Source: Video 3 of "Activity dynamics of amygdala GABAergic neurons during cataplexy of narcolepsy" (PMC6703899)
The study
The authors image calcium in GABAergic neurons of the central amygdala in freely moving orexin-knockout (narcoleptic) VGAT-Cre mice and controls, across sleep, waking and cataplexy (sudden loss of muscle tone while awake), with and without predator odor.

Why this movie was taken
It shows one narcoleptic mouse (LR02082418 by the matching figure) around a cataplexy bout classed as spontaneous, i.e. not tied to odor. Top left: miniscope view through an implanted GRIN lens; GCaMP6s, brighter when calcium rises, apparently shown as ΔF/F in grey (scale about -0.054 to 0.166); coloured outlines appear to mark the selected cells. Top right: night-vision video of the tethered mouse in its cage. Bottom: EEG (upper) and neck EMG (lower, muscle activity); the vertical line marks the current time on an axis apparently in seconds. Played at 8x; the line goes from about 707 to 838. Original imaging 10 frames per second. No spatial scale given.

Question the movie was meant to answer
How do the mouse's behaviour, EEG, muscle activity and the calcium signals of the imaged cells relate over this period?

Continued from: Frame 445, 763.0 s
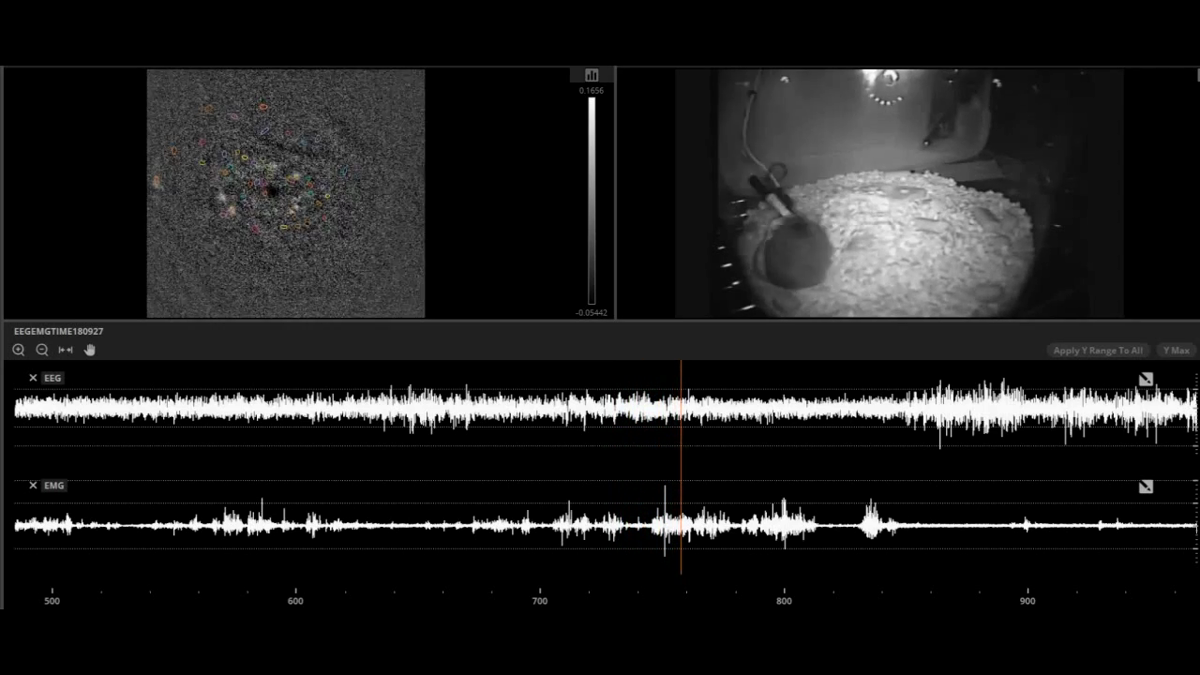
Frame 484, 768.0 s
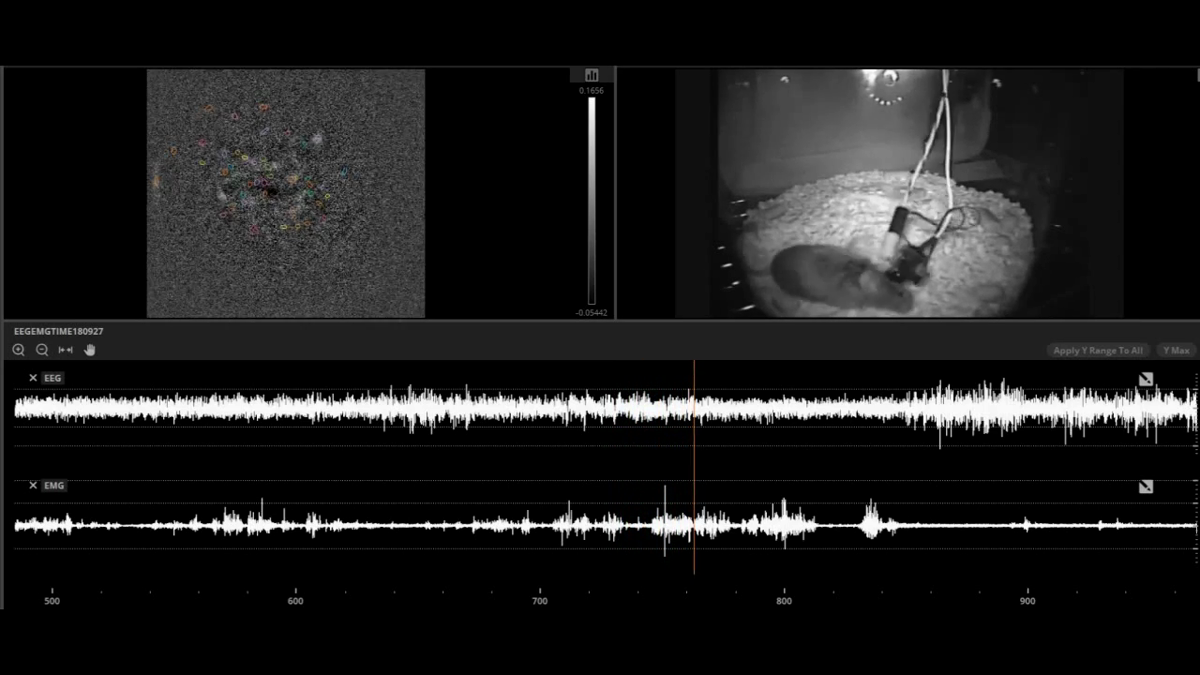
The mouse reverses its turn and sets off again under full motor control, while the small set of amygdala neurons recruited by the previous pivot falls quiet. As the display's clock moves from about 758 to 763 s, it swings its head and shoulders back from the cage wall, then extends its trunk and walks out over the bedding. Neck EMG stays active and the EEG steady, as expected for active waking.

The two lower-left cells remain bright for about another second, then dim as the head comes round. Their slow loss across changing head positions strengthens the case for calcium clearance after firing. Most GABAergic neurons then sit near baseline through the fastest part of the turn, so turning itself does not drive them as a group.

As the mouse stretches forward, a cell-sized spot in the upper-right cluster brightens, with weaker, diffuse signal elsewhere. The dark patch changes shape at the same time, so displacement may contribute, and only persistence would favour new firing.

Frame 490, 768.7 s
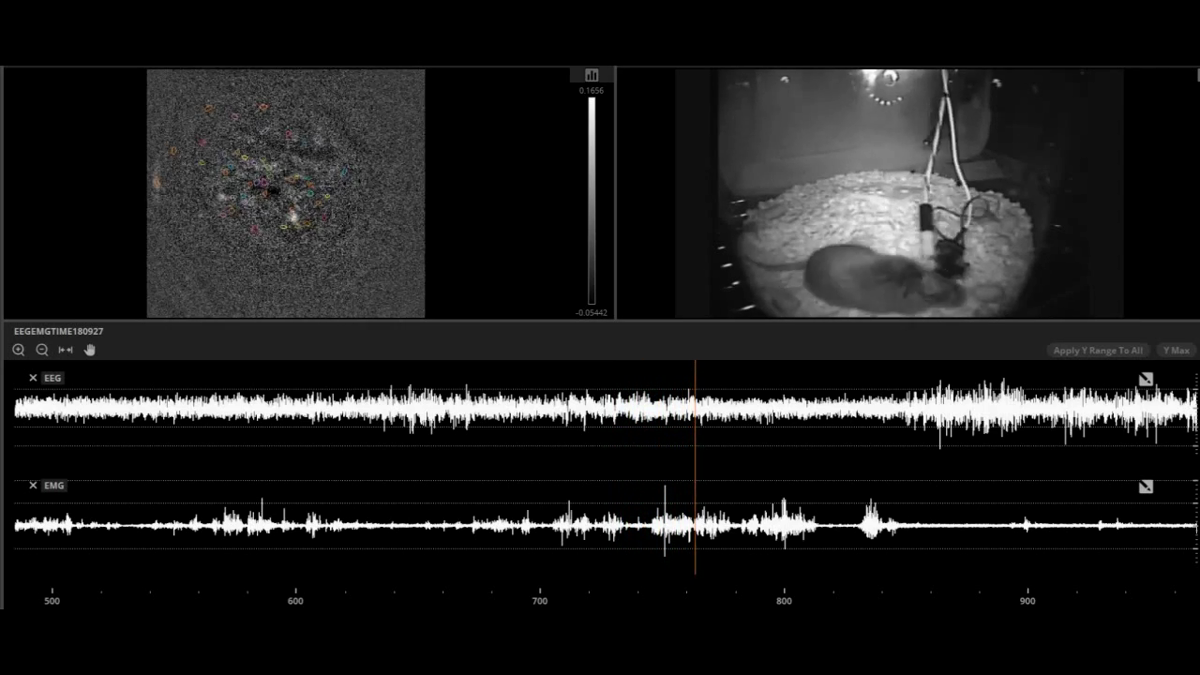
The mouse keeps walking over the bedding under full motor control, and the bright signal in the amygdala moves to a different place in the cluster. The display's clock advances less than a second, from about 763 to 764 s, while the body and tail come forward behind the head. Neck EMG stays active and the EEG is unchanged.

The upper-right signal weakens almost at once and is largely lost in well under a second. It fails the persistence test set earlier, so displacement is the likelier explanation than GCaMP6s reporting new firing. A compact, cell-sized spot low in the cluster brightens over the same few tenths of a second and is still bright at the end. One or two GABAergic neurons could be firing with the step, but a dark band and faint curved streaks appear across the upper cluster at the same moment, so tissue shift probably contributes. Most neurons stay near baseline, with no population-wide rise.

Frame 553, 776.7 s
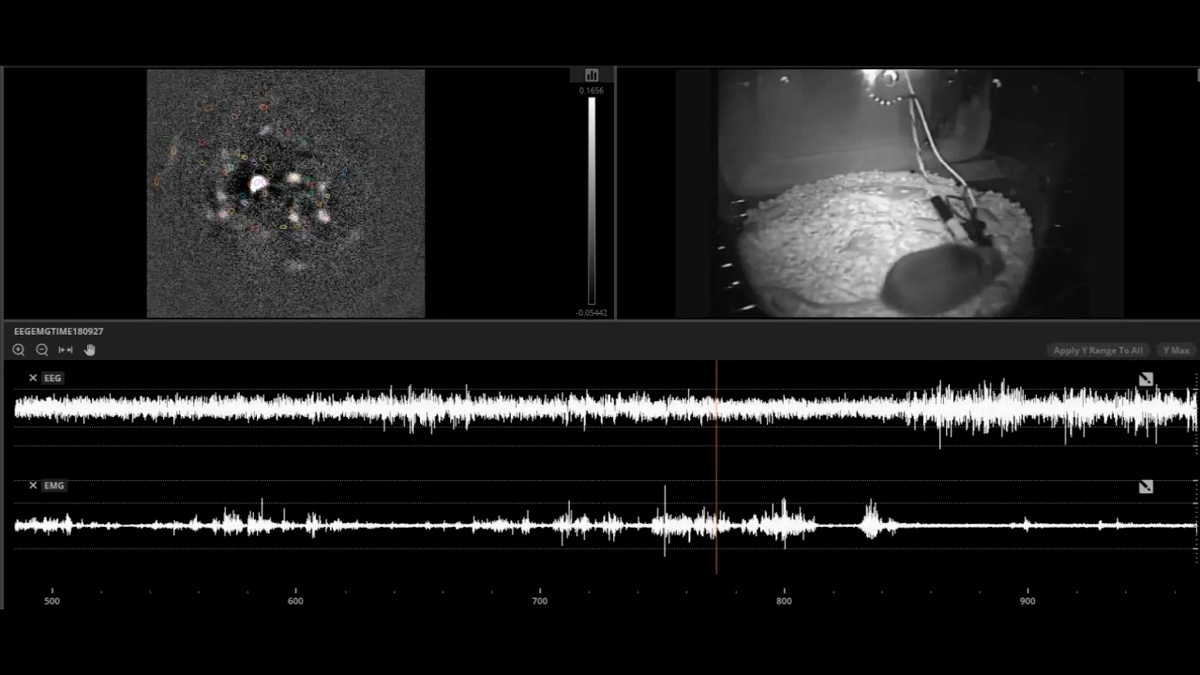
Several amygdala GABAergic neurons now become active together while the mouse keeps full motor control, the strongest recruitment so far. As the display's clock moves from about 764 to 772 s, it walks to the edge of the bedding, draws its body in and repeatedly raises, lowers and turns its head, probably investigating the cage. Neck EMG stays active and the EEG steady, so the rounded posture is not a collapse.

The low-cluster spot persists for about 8 s and gains company in stages: cells above and beside it within about 1.5 s, one at lower left next, then a very bright central cell by about 769 s. That cell stays bright as the lower-left one fades. Such staggered timing, with each bright cell keeping its position to within a small fraction of its width across changing head positions, favours GCaMP6s reporting repeated firing in separate cells. Their dark surrounds deepen as the cells brighten, as background filtering would produce, and do not indicate displacement; arcs at the lens margin rise with the cells too. Many outlined cells remain near baseline. With atonia still some 40 s away, exploration or arousal explains this better than cataplexy onset.

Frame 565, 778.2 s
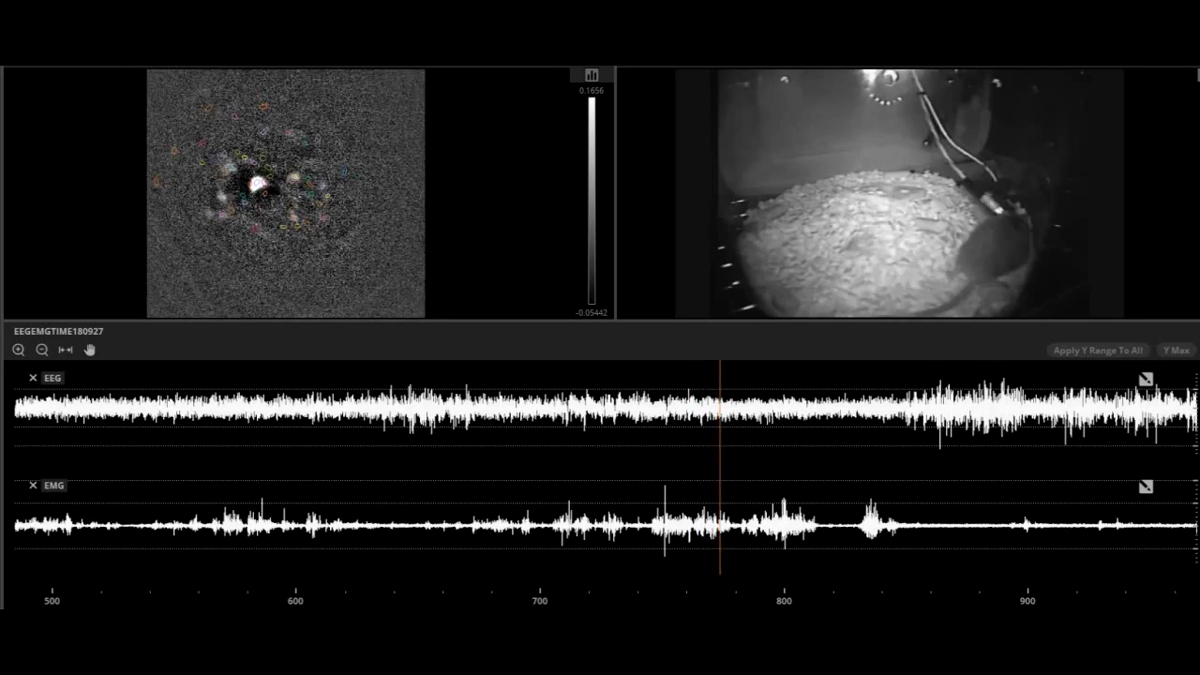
The mouse turns away from the edge of the bedding and sets off along it, and the recent co-activation of amygdala neurons breaks up cell by cell. As the display's clock moves from about 772 to 774 s, the body holds nearly in place, then swings round and walks off with the tail trailing. Neck EMG is still active and the EEG steady, so this is purposeful waking locomotion.

The lower-right and low-cluster cells dim over one to two seconds, starting before the main body displacement, with the cell above them following and the central cell bright throughout. Unequal decay favours calcium clearance in neurons that have stopped firing at different times. The central cell sits at the ceiling of the display, so its apparent steadiness could hide a slow decline; continued spiking is possible but not shown. Recruitment is narrowing as the mouse moves off, which gives no sign of a population build-up toward cataplexy.

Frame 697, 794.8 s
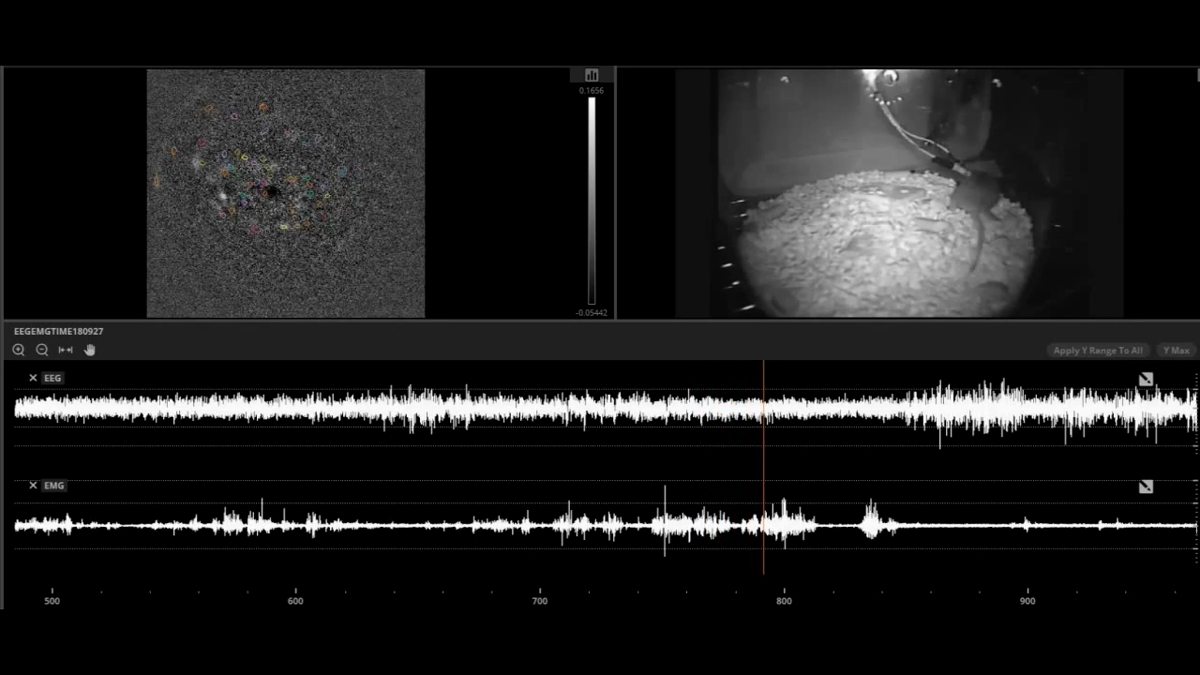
The mouse goes on exploring with posture intact, while its strong amygdala recruitment drains away and is followed by one separate event and then weak, scattered activity. As the display's clock moves from about 774 to 792 s, it stretches toward the cage wall, raises and turns its head near 777 to 783 s, then rounds its back and moves along the far edge of the bedding. Neck EMG dips for a few seconds around 780 s while the head is held up, so this is not atonia; bursts then return, with no clear EEG change.

The long-active central cell declines smoothly from about 777 s, is at half brightness near 781 s and lingers faintly to about 790 s, probably as firing stops and calcium clears. A cell near the top of the cluster brightens within about a second at 778 to 779 s and decays over the next 6 s while the head is largely held up, which favours calcium. From about 785 to 789 s, as the mouse moves on, several low, left-hand and upper cells brighten weakly and briefly, then subside. The strong co-activation has thus ended some 20 to 30 s before the candidate cataplexy, arguing against one continuous build-up, although the field is not silent.

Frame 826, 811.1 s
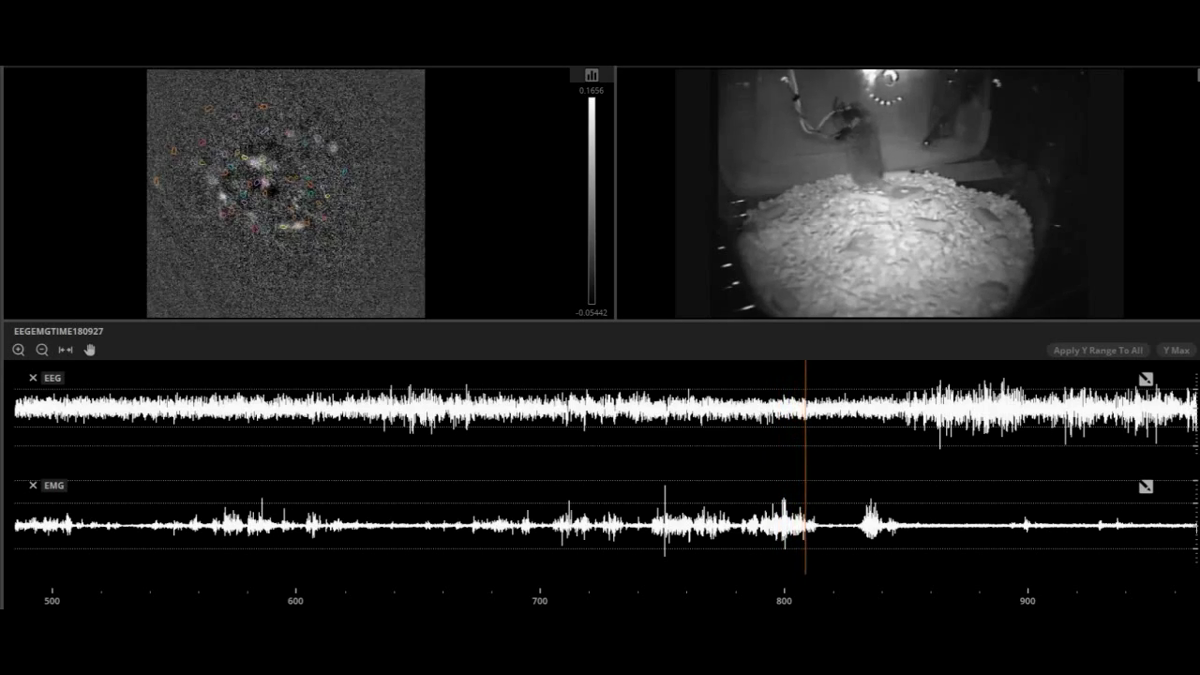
A changing set of amygdala GABAergic neurons is active in the seconds before muscle tone fails, while the mouse still has full motor control. As the display's clock moves from about 792 to 809 s, it works along the far edge of the bedding, head low, then rears upright against the wall from about 807.5 s. Neck EMG is vigorous, with its largest burst near 800 s, and the EEG shows no clear change.

Recruitment passes from cell to cell. A low-cluster cell flashes at about 793 to 794 s; a lower-right cell fires in three bursts between 793 and 800 s and is then largely quiet; a right-hand cell is bright from about 800 to 803 s and an upper one near 806 s. As the mouse rises, the upper-central neuron, a low cell beside the one that flashed earlier, and an upper-right cell brighten together, the upper-central one within half a second. Fixed positions across changing postures favour calcium.

About a third of the sites that brighten in this movie are active at any one time here, fewer than in the earlier exploration. Rearing and arousal could explain the late group; the EMG drop is only 3 to 4 s away, so it could also be part of cataplexy's lead-in.

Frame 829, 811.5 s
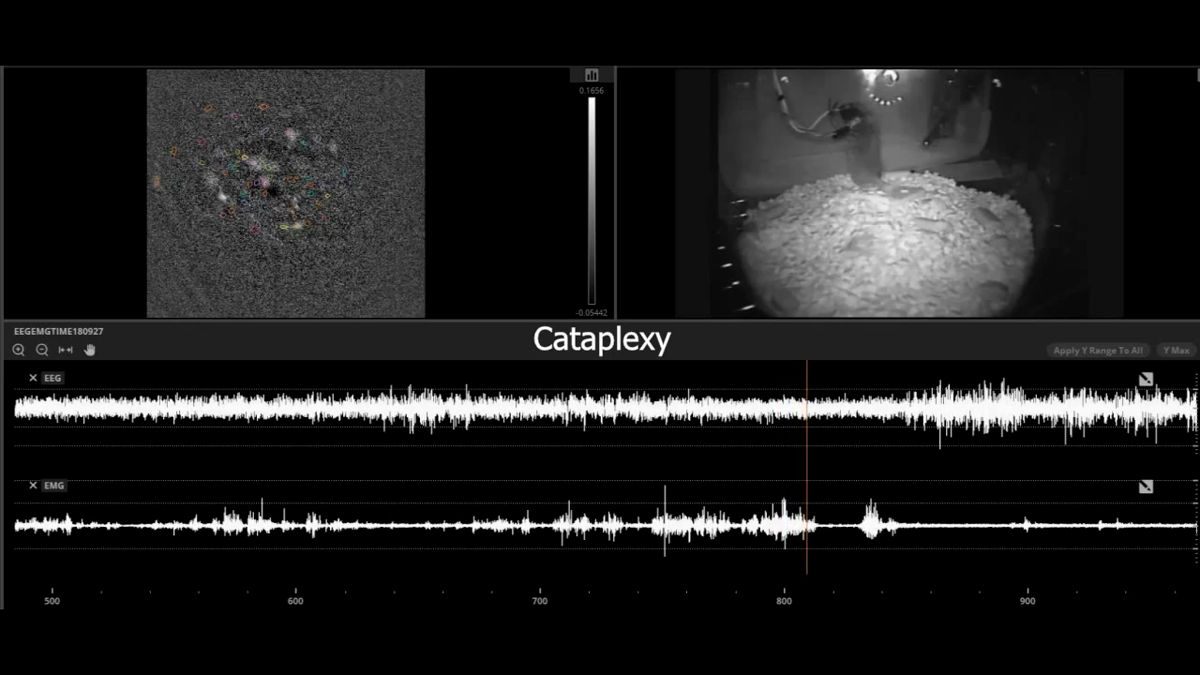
The authors mark cataplexy as starting here, but complete atonia has not yet arrived. The display's clock advances less than a second, to about 809.5 s. The mouse stays reared against the wall with only slight movement, so postural muscles must still be supporting it. Neck EMG has just fallen to about half its level of the previous seconds and continues weakly until about 812 s on the trace; the EEG does not change. The label may therefore mark a partial loss of tone or a behavioural arrest, or simply follow the scoring epoch; a pause while rearing would also need less neck drive.

The amygdala GABAergic neurons are active at this boundary but already waning. The upper-central and upper-right cells that brightened with the rear lose about half their signal in under a second and the low cells dim, while one upper cell strengthens slightly and the left-hand cells hold steady. With the body nearly still, large head displacement is a weak explanation for these cell-sized changes. Firing in the cells tied to the rear has probably slackened as the movement ended, so the marked onset falls just after the local peak and not on a rise.

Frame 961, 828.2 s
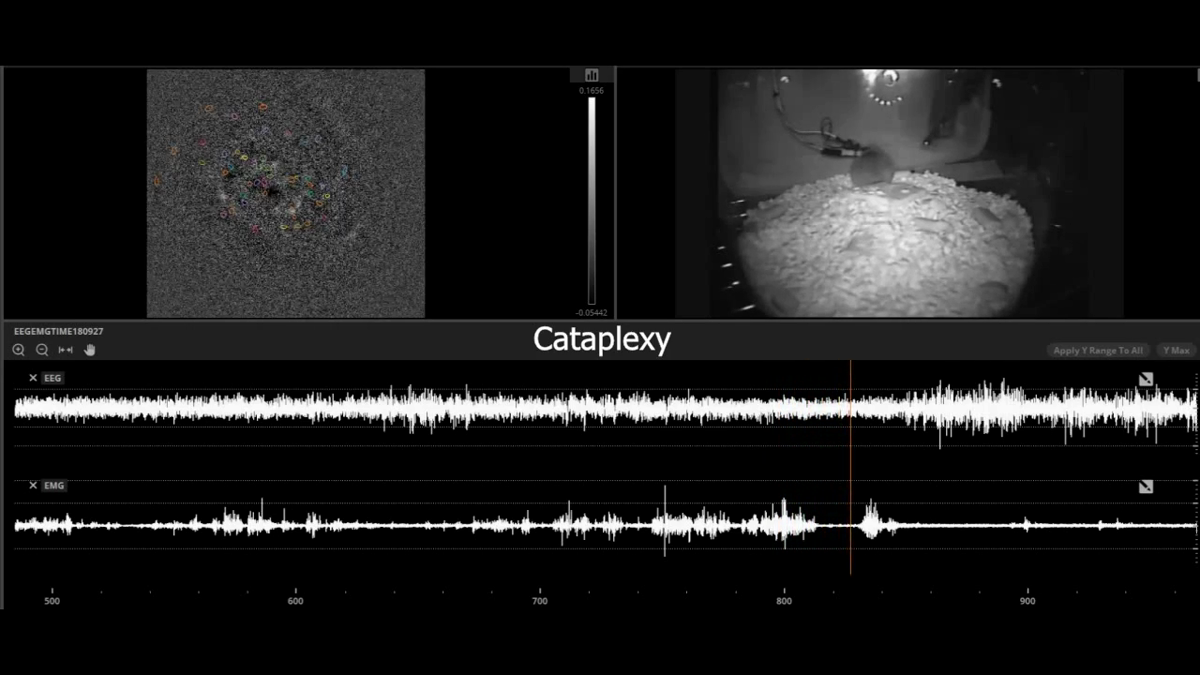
The mouse loses muscle tone and collapses, and the clearest amygdala event comes about 2 s afterwards, in a motionless animal. As the display's clock moves from about 809.5 to 827.5 s, the mouse stands nearly still for 3 s, buckles within about half a second at 812.5 s and is slumped at the wall by 813 s, just as neck EMG goes flat. It then lies immobile apart from slight head shifts near 818.5 and 825 s. This is cataplexy: motoneurons are probably being inhibited by the REM-sleep atonia circuit. The EEG stays low in amplitude, compatible with waking or a REM-like state, so it cannot itself show awareness.

Amygdala activity goes on waning while the mouse still stands, and few cells are bright as it falls. A low-cluster GABAergic neuron then flares from about 814.8 s, joined by upper cells, stays bright to 818 s and is gone by about 821 s. With no visible movement through most of this, the flare is good evidence of firing. Because it follows the collapse, it cannot have started the attack, though it could help deepen or sustain it, or reflect the animal's response to paralysis. Afterwards most cells sit near baseline while atonia continues, with only weak patches and a margin arc near 826 to 827 s.

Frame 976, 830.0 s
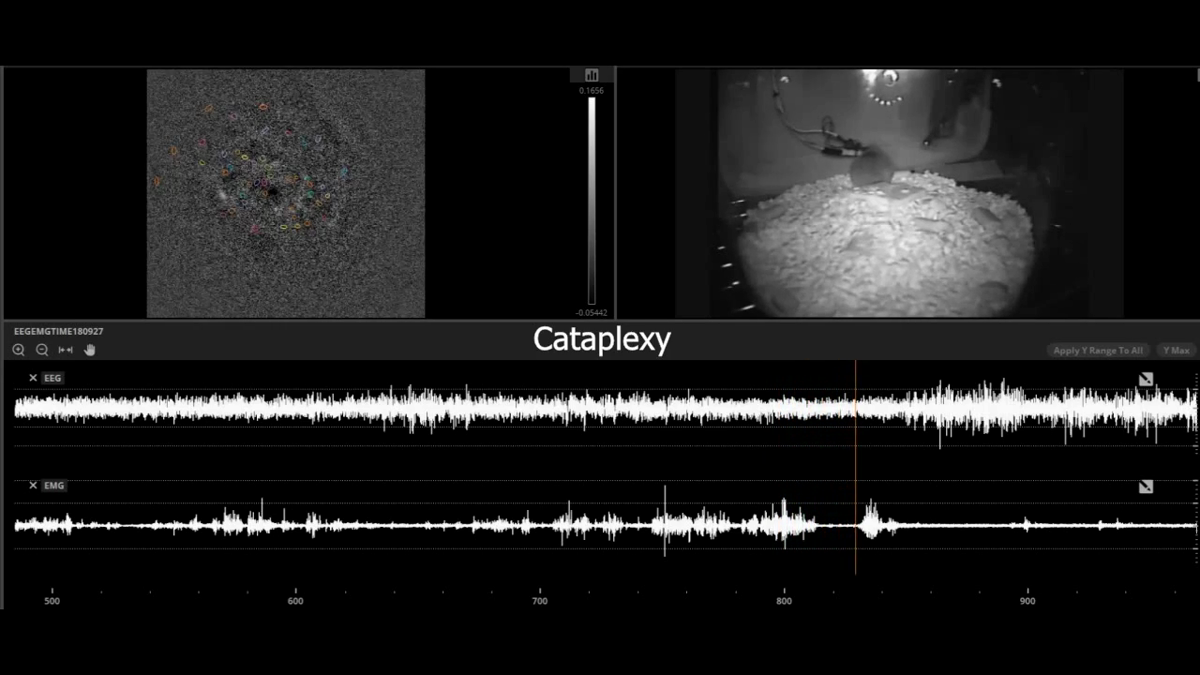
The mouse remains in cataplexy, with its motoneurons probably still inhibited. As the display's clock moves from about 827.5 to 829.4 s, the body stays slumped against the wall without visible movement, neck EMG is flat and the EEG keeps its low amplitude. The trace ahead shows muscle activity returning near 832 s, so the atonia circuit holds until shortly before tone recovers.

Amygdala GABAergic neurons show no recruitment ahead of that recovery. The weak patches low in the cluster fade over about 1 to 2 s, while a left-hand spot persists faintly. The distant streak goes sooner than these patches, leaving room for a little GCaMP6s decay, but faint arcs come and go on the right, so displacement remains at least as likely. With activity this low, sustained strong firing of the imaged cells does not appear necessary to maintain paralysis, although unimaged neurons or low firing rates below detection could still contribute.

